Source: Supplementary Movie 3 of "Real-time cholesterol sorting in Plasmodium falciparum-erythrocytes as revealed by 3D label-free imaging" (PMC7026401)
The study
The authors use holotomographic microscopy, which reconstructs refractive index (RI) in 3D without stain or fixation, to film live human red blood cells with and without P. falciparum (3D7 strain), and ask how the parasite, which cannot make cholesterol, obtains it.

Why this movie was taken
It belongs to the tests with ezetimibe, a drug that blocks cholesterol uptake in human cells. The text cites it for ezetimibe-treated uninfected and infected cells, the latter with ring-stage parasites; which cells in view are infected is not stated. Colours are RI ranges assigned by the authors, not molecular markers: red, outer membrane leaflet; yellow, inner leaflet, taken to contain cholesterol; blue, membrane cytoskeleton or protein complex; pink-orange, parasite nuclei. It is a single-panel 3D rendering with an axis symbol at lower left. Dose (80 µM in related figures), treatment time, frame interval and scale are not given for this movie.

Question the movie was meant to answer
Under ezetimibe, how are the RI-defined membrane layers and internal structures of the red cells arranged, and do they change over time?

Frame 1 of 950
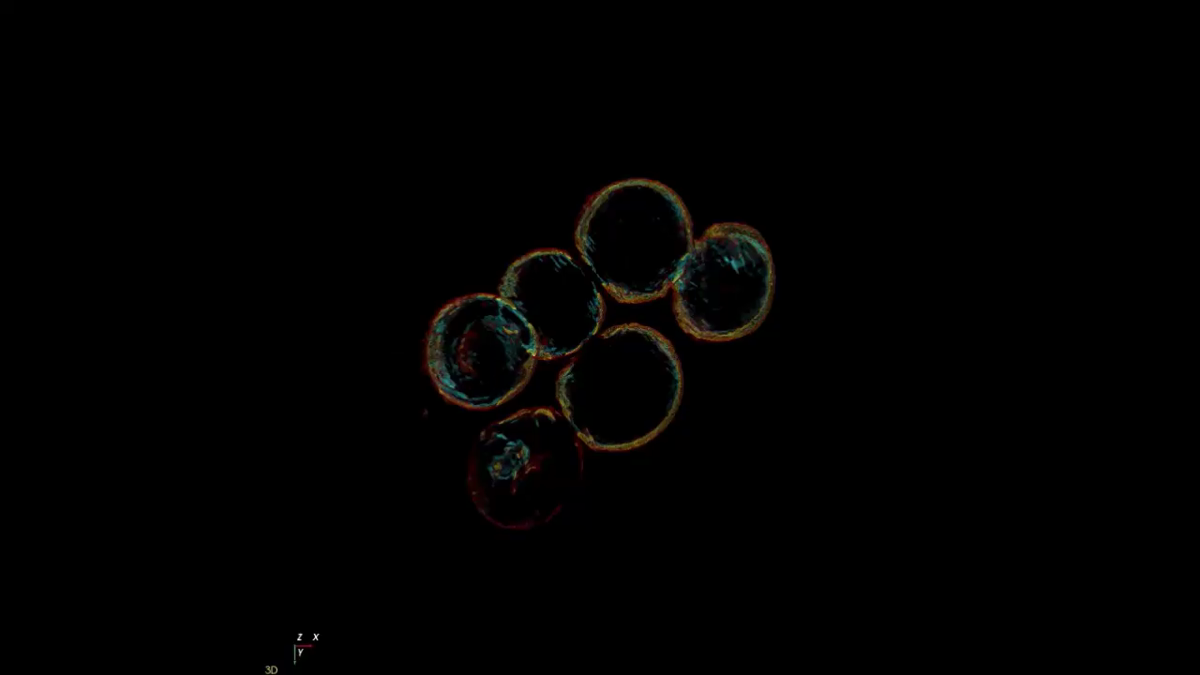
Six human red cells lie in a loose cluster. A mature red cell has no nucleus and makes no cholesterol; its bilayer, anchored to a spectrin-actin skeleton, exchanges cholesterol with plasma lipoproteins. Plasmodium falciparum cannot make cholesterol either, so a ring-stage parasite, enclosed in its vacuole inside the red cell, must draw on host or external supplies. Ezetimibe, known for blocking NPC1L1-dependent cholesterol uptake in the gut, tests whether restricting uptake alters these membranes.

Five cells keep a largely continuous rim, with the range assigned to the outer leaflet outside that assigned to the cholesterol-containing inner leaflet, and patches of the skeleton/protein range further in. These bands are much thicker than a real bilayer, so they probably trace the refractive-index gradient at the cell edge rather than resolved leaflets. The dark interiors are not empty: haemoglobin probably falls outside the displayed ranges.

The lowest cell differs: its rim is thin, broken and mostly outer-leaflet range, while a compact cluster of skeleton/protein-range material with inner-leaflet-range specks sits inside. That makes it the best candidate for infection, though membrane damage could look similar. The leftmost cell also holds internal material, more diffusely. Without an untreated comparison, none of this can yet be attributed to ezetimibe.

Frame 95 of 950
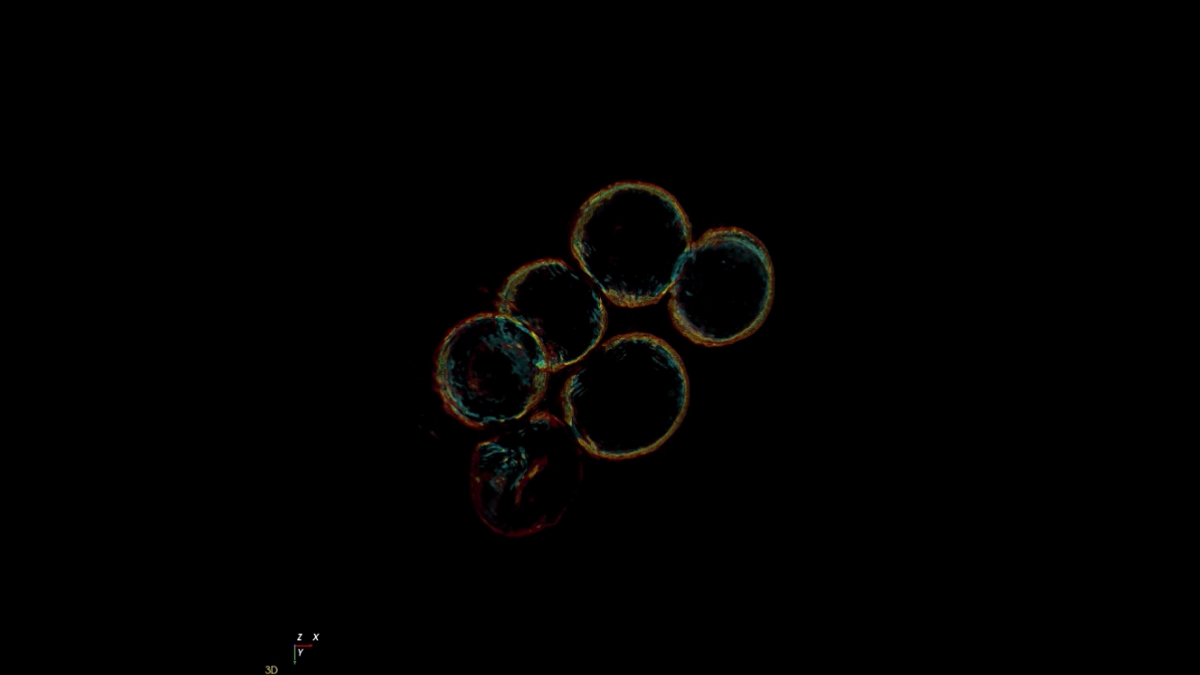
The lowest cell is still the most changeable in the cluster. Its skeleton/protein-range material goes from a compact clump to loose streaks, a branched form, a compact loop and finally an open spread, while its thin rim shifts too. Ring-stage parasites are known to change shape inside their vacuole, but because rim and contents change together, flexing or tilting of a weakly supported cell is at least as likely. The leftmost cell has settled closer to it, and the lowest cell's facing edge now looks indented, probably from contact.

In the leftmost cell, an inner-leaflet-range patch beside the neighbour it overlaps grows, then fades almost completely. Bending or overlapping membrane could do this without any cholesterol being moved. The rightmost cell loses its bright internal patch early and does not regain it, perhaps as its surface changed tilt.

The five well-defined rims keep their layered order, so these membranes show no progressive breakdown under ezetimibe over this interval.

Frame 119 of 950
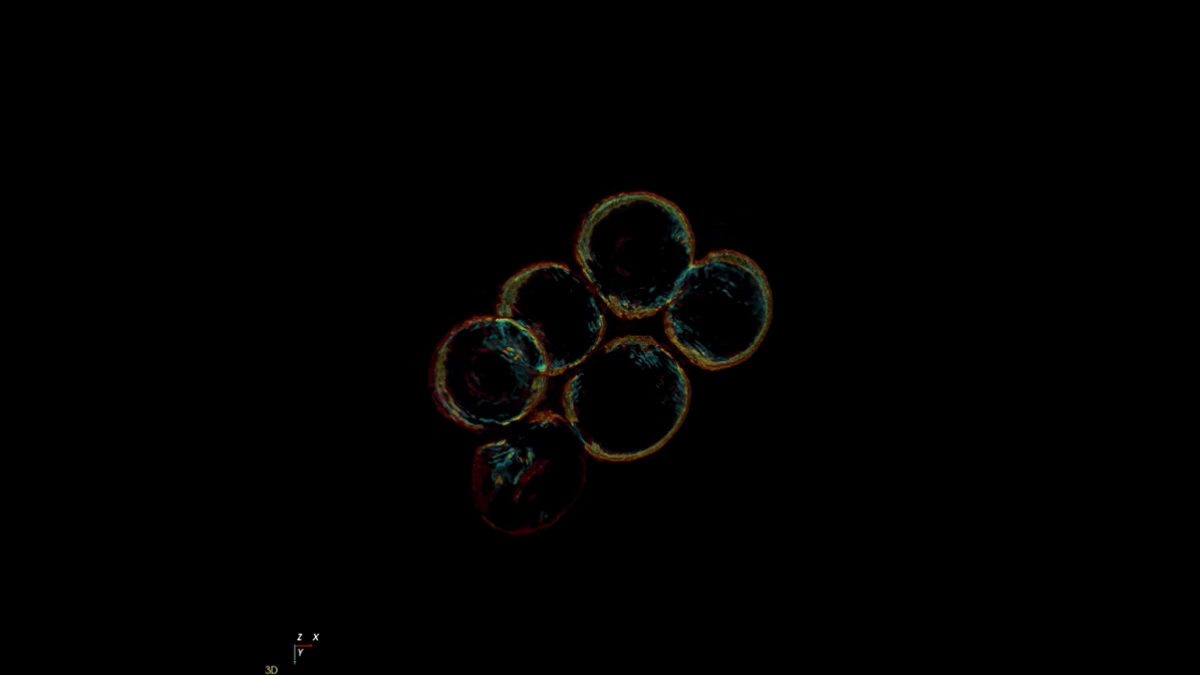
The red cells are packing closer together. Mature red cells cannot crawl, so the top and rightmost cells are probably carried by drift or weak adhesion as they shift, still touching, toward the central lower cell, the rightmost moving furthest. The gap between them narrows. The central cell's edge facing that gap flattens, and skeleton/protein-range streaks appear beneath it. Its spectrin-supported membrane is probably bending or tilting under a neighbour's push, which would change the refractive-index gradient there without new protein arriving. The shift appears as one step after an unchanged stretch, probably one new reconstruction, so its speed cannot be judged.

The top cell gains faint outer-leaflet-range arcs near its centre, resembling those in the leftmost cell. They may outline the central dimple and are weak evidence for a parasite.

In the lowest cell, the inner-leaflet-range streak fades while the skeleton/protein-range cluster stays put. Rims elsewhere keep their layering, so ezetimibe causes no visible breakdown.

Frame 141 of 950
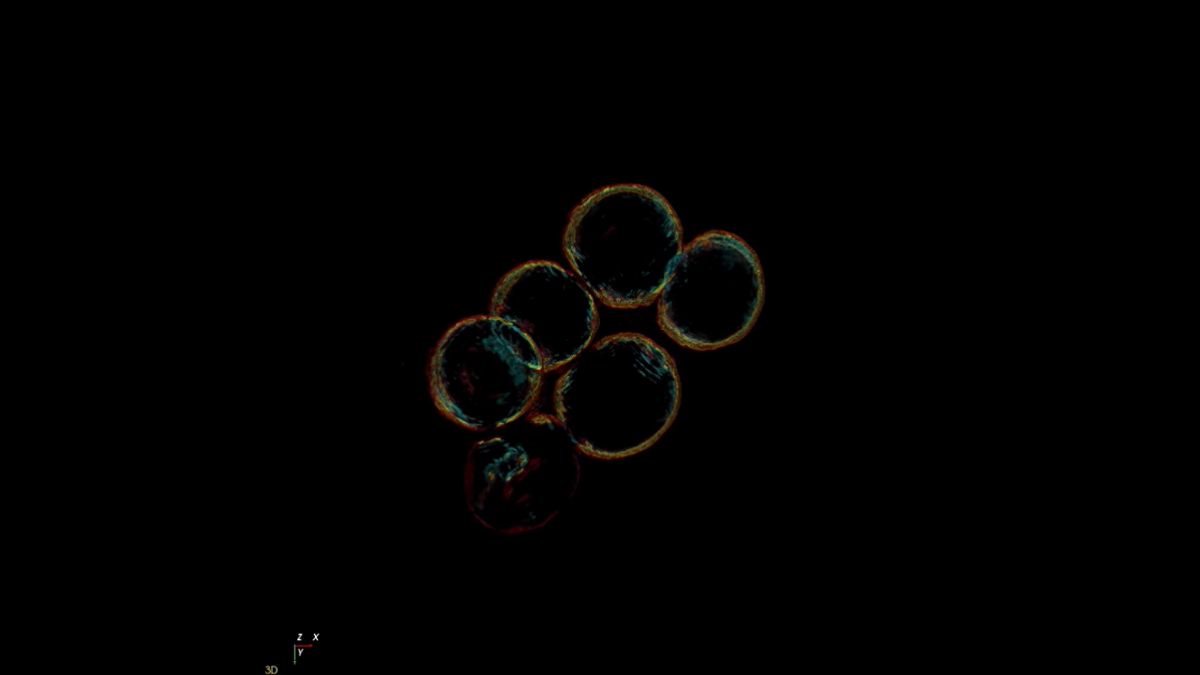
The cluster loosens again: the top and rightmost cells move away from the central lower cell, the rightmost furthest, while still touching each other. This reversal argues against steady aggregation and fits weakly adherent cells carried by drift, especially as the whole group also shifts sideways. It again comes as one step.

As the gap widens, the central cell's flattened edge rounds up, as an elastic spectrin-supported membrane would. Its skeleton/protein-range streaks persist, however, now as aligned arcs at one shoulder, so my earlier idea that a neighbour's push produced them is weakened; local membrane tilt may suffice.

The top cell's central arcs shrink to one faint streak and the leftmost cell's partial rings break up, making both poor evidence for stable parasites. The leftmost cell also loses its inner-leaflet-range patch, while skeleton/protein-range material remains near the overlap.

In the lowest cell, that material gathers into a loop again. Its persistence through changing shapes keeps infection plausible, but a loop alone does not identify a ring stage. The other rims stay layered under ezetimibe.

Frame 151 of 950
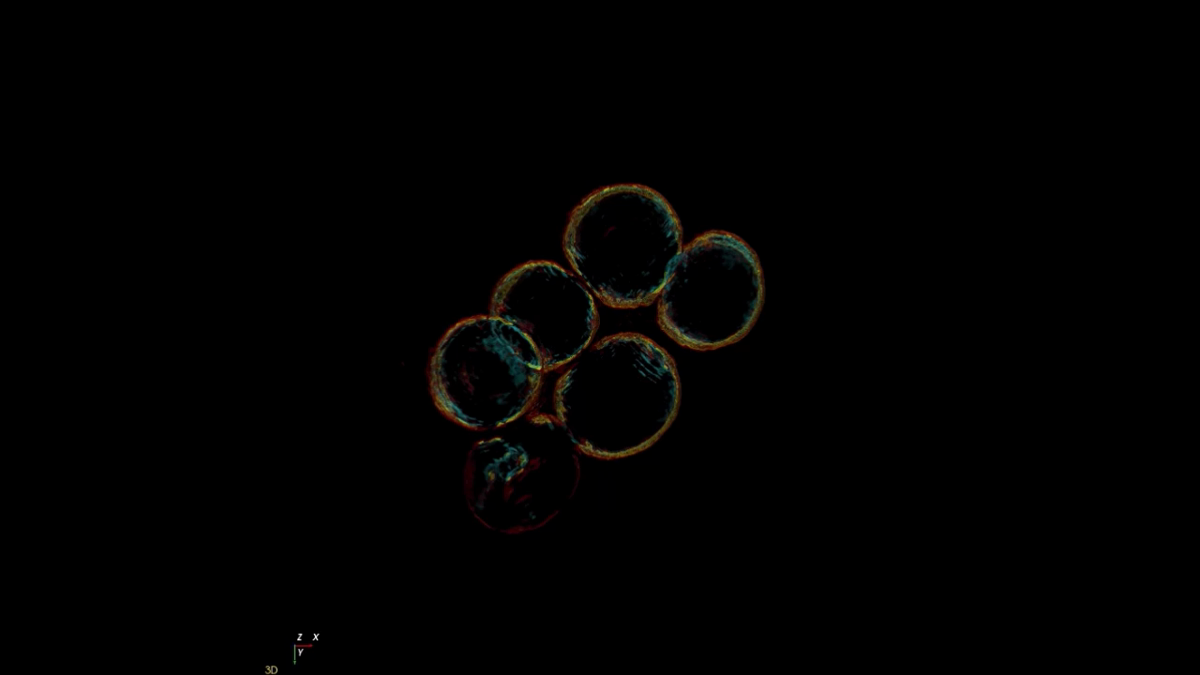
The six red cells did not visibly change: every contact, the overlap between the leftmost cell and its neighbour, the central cell's aligned arcs and the lowest cell's loop of skeleton/protein-range material are all as they were. Even the fine streaks match. A live red cell membrane flickers constantly, and small internal structures had been reshaping between earlier steps, so this exact match probably means that one reconstruction is being held on screen rather than that the cells have come to rest.

The interval therefore neither supports nor weakens infection of the lowest cell, because a loop that lasts within a single time point says nothing about a parasite's stability. Nor does the unchanged layering of the other rims add evidence about how these membranes tolerate ezetimibe.

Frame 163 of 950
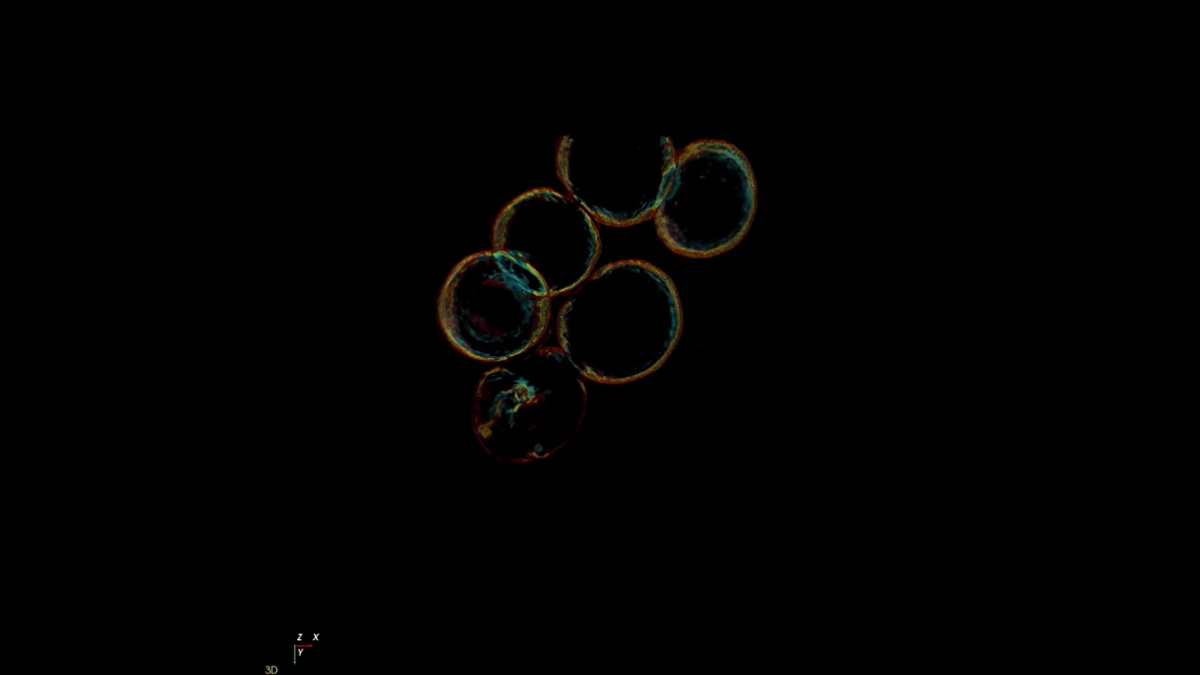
The red cells are carried together by roughly two-thirds of a cell diameter in one step, far more than in any earlier step, so the stage or imaged volume was probably recentred. The cluster also turns slightly, the rightmost cell travelling furthest and the leftmost least, with contacts held. Recentring alone would not turn the group, so drift of mutually adherent cells probably adds to it. The top cell's missing arc is cut off by the edge of the imaged volume, not lost membrane.

The central cell's aligned arcs disappear as the gap to the rightmost cell opens a little further, leaving a smooth skeleton/protein-range lining. This favours transient tilt or an optical effect of the neighbour over a stable structure. In the leftmost cell, broken arcs again form a ring around a dark centre, probably the slope of its dimple, although an internal structure is possible.

The lowest cell changes most: its loop condenses into a small knot with an inner-leaflet-range edge around a darker centre, trailing streaks, while two rounded bodies appear near its rim. These may be vesicles, folded membrane or parasites; without a clear nuclear-range signal, infection remains unproven. The other visible rims stay layered under ezetimibe.

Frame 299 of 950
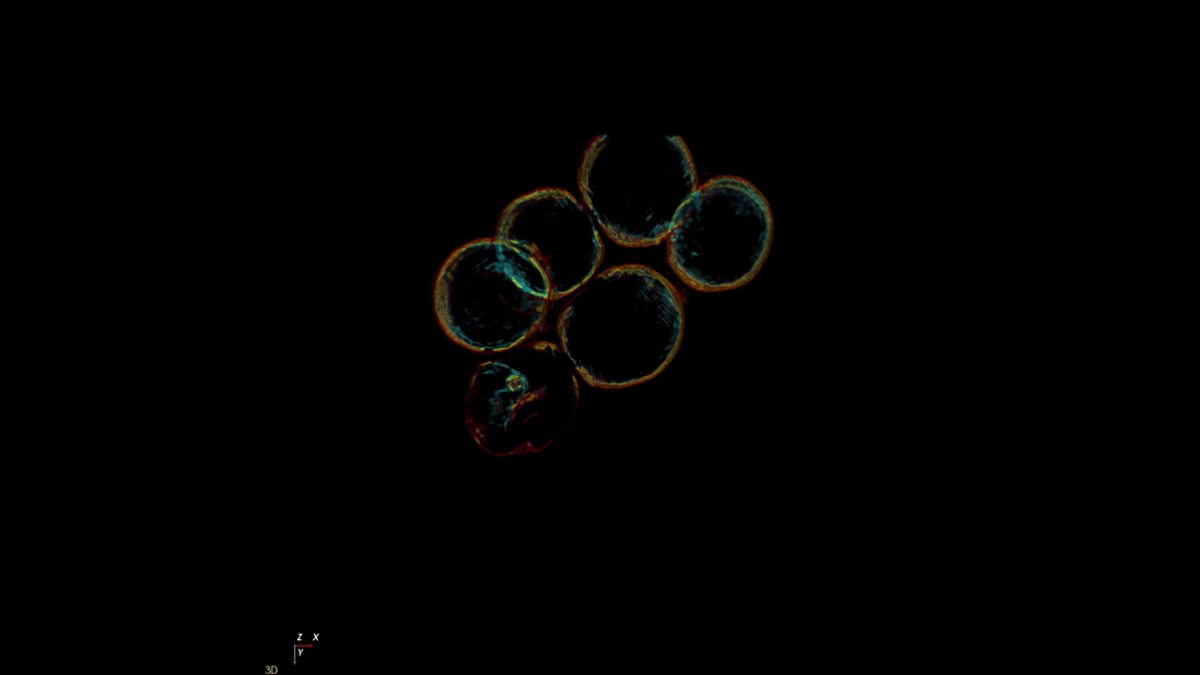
The red cells tighten again: the rightmost cell swings toward the central lower cell, retreats, then returns to about the same distance, with the top cell moving less. This back-and-forth fits adherent cells carried passively by drift. The two overlaps do not simply hold, however: the leftmost cell slides a little further over its neighbour, and a narrow lens opens between the top and rightmost cells. Outer-leaflet-range material appears faintly in the narrowed gap beside the rightmost cell, perhaps where two membranes nearly touch.

The central cell's aligned arcs return at its shoulder when that gap narrows, vanish when it widens and return when it narrows again. A skeleton rebuilding itself is therefore unlikely; an optical or bending effect of the close neighbour fits better. The leftmost cell's ring breaks into scattered fragments, as a tilting dimple might.

In the lowest cell, the knot keeps its place and opens more than once into an inner-leaflet-range ring around a darker core. That persistence favours a discrete internal body, possibly a parasite, over a chance fold. The streak beside it, at first only in outer-leaflet range, gains inner-leaflet range, and a fainter second streak appears parallel to it. Of the two rounded bodies, the lower one fades, but the one at the side rim returns at the same place, so it may be a fixed fold rather than a free vesicle. The other rims remain layered under ezetimibe.

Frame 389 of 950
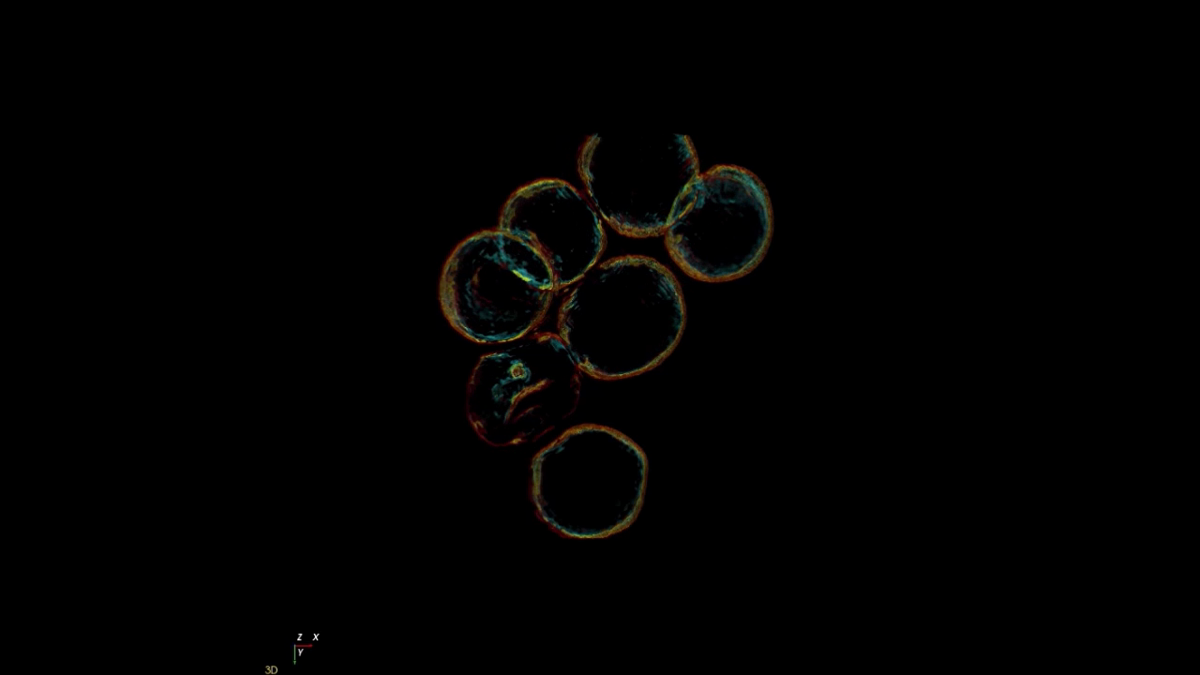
A seventh red cell appears close to the lowest cell. It is absent, then fully present in one step, so neither its path nor whether it has stopped can be seen; the sliver of a cell that briefly crossed the far edge earlier shows that loose cells are moving past. The newcomer has a layered rim and almost empty interior, so the lowest cell's thin rim and crowded contents are peculiar to that cell rather than a uniform effect of ezetimibe.

In the lowest cell, the knot is now a small rounded body at every time point, with a skeleton/protein-range border, an inner-leaflet-range shell and a darker, reddish-orange core. It keeps its place as the cell drifts and the skeleton/protein-range streaks around it thin out. From outside in, this is the rim's sequence reversed, so refractive index probably falls toward the core, as reported for the vacuole region of other ring-stage cells (PMC9673388). This strengthens the case for a parasite, but the core cannot be separated from outer-leaflet range, and the shell does not prove a cholesterol-rich vacuole membrane.

The lens where the top and rightmost cells overlap becomes clear, probably one edge riding over the other. The intact rims remain layered.

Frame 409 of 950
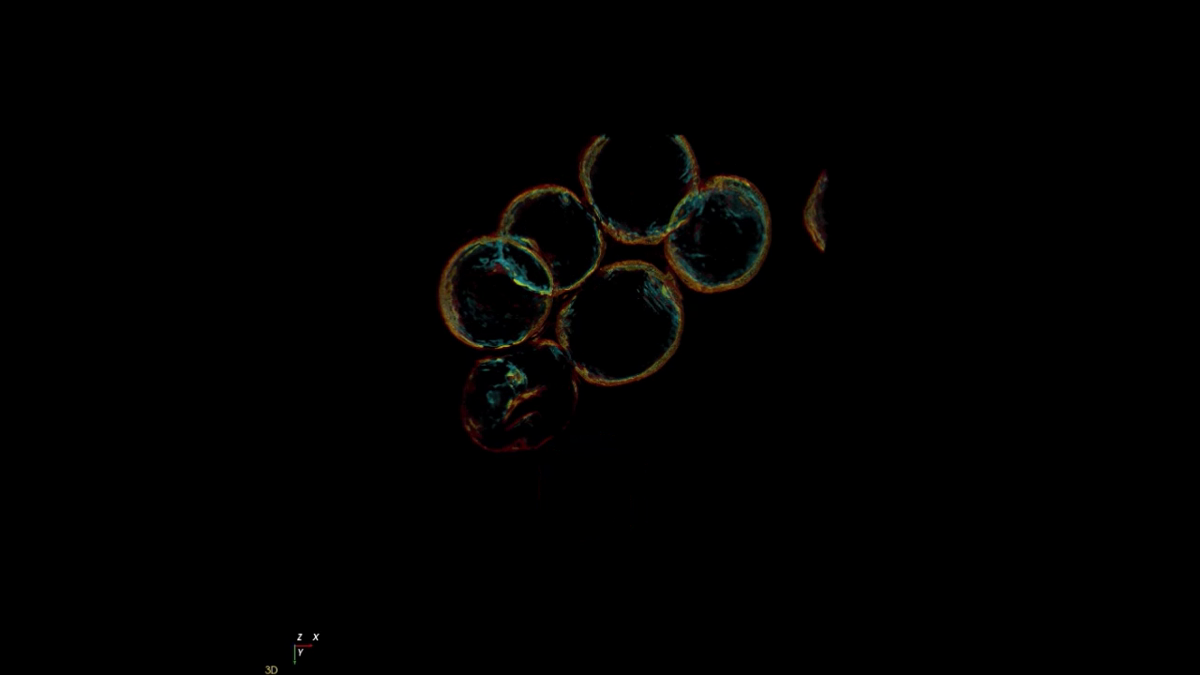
The seventh red cell has gone and part of another lies at the far edge, so free cells are still drifting past while the six stay together. The newcomer was only passing the lowest cell, or at most briefly touching it.

In the lowest cell, the rounded body loses its closed inner-leaflet-range shell and becomes an irregular bright patch, still in the same place relative to the two curved streaks below it. A parasite could look like this if it changed shape or tilted, but so could a fold, so the persistent position supports infection better than the ring outline did. Other ring-stage parasites are known to switch between amoeboid and rounded forms (PMC12116788).

The rightmost cell edges closer to the central cell, whose shoulder arcs strengthen and gain an inner-leaflet-range patch. Local contact or tilt, or fringes from the neighbouring cell, would explain this without cholesterol moving. The leftmost cell's ring fragments fade. The well-defined rims remain layered under ezetimibe.

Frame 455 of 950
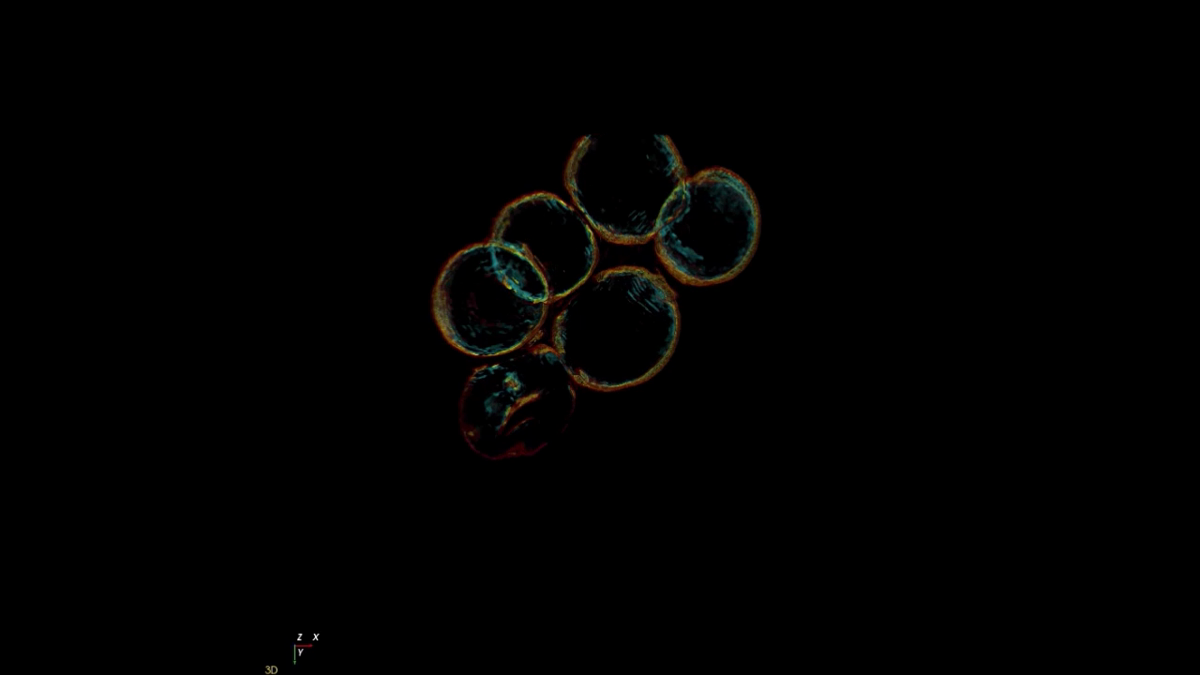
The six red cells turn together as a linked group. The leftmost and lowest cells move one way and the rightmost the other, with the overlaps kept, while the gap between the top and central cells widens slightly. Passive drift of adherent cells still explains this. The cell at the far edge has gone, so it too was only passing.

The central cell's shoulder arcs spread into longer, evenly spaced parallel lines and its inner-leaflet-range patch fades. Similar lines appear in the top cell facing it, and short streaks lie in the gap outside the leftmost and lowest cells, where there is no membrane skeleton. This favours optical fringes between close cell edges over my earlier membrane ripples.

In the lowest cell, the patch rounds up into a shelled body again, then becomes less regular, staying beside the same curved streaks. That recurrence strengthens the case for a discrete body, possibly a parasite, without showing a nucleus. The other rims stay layered under ezetimibe.

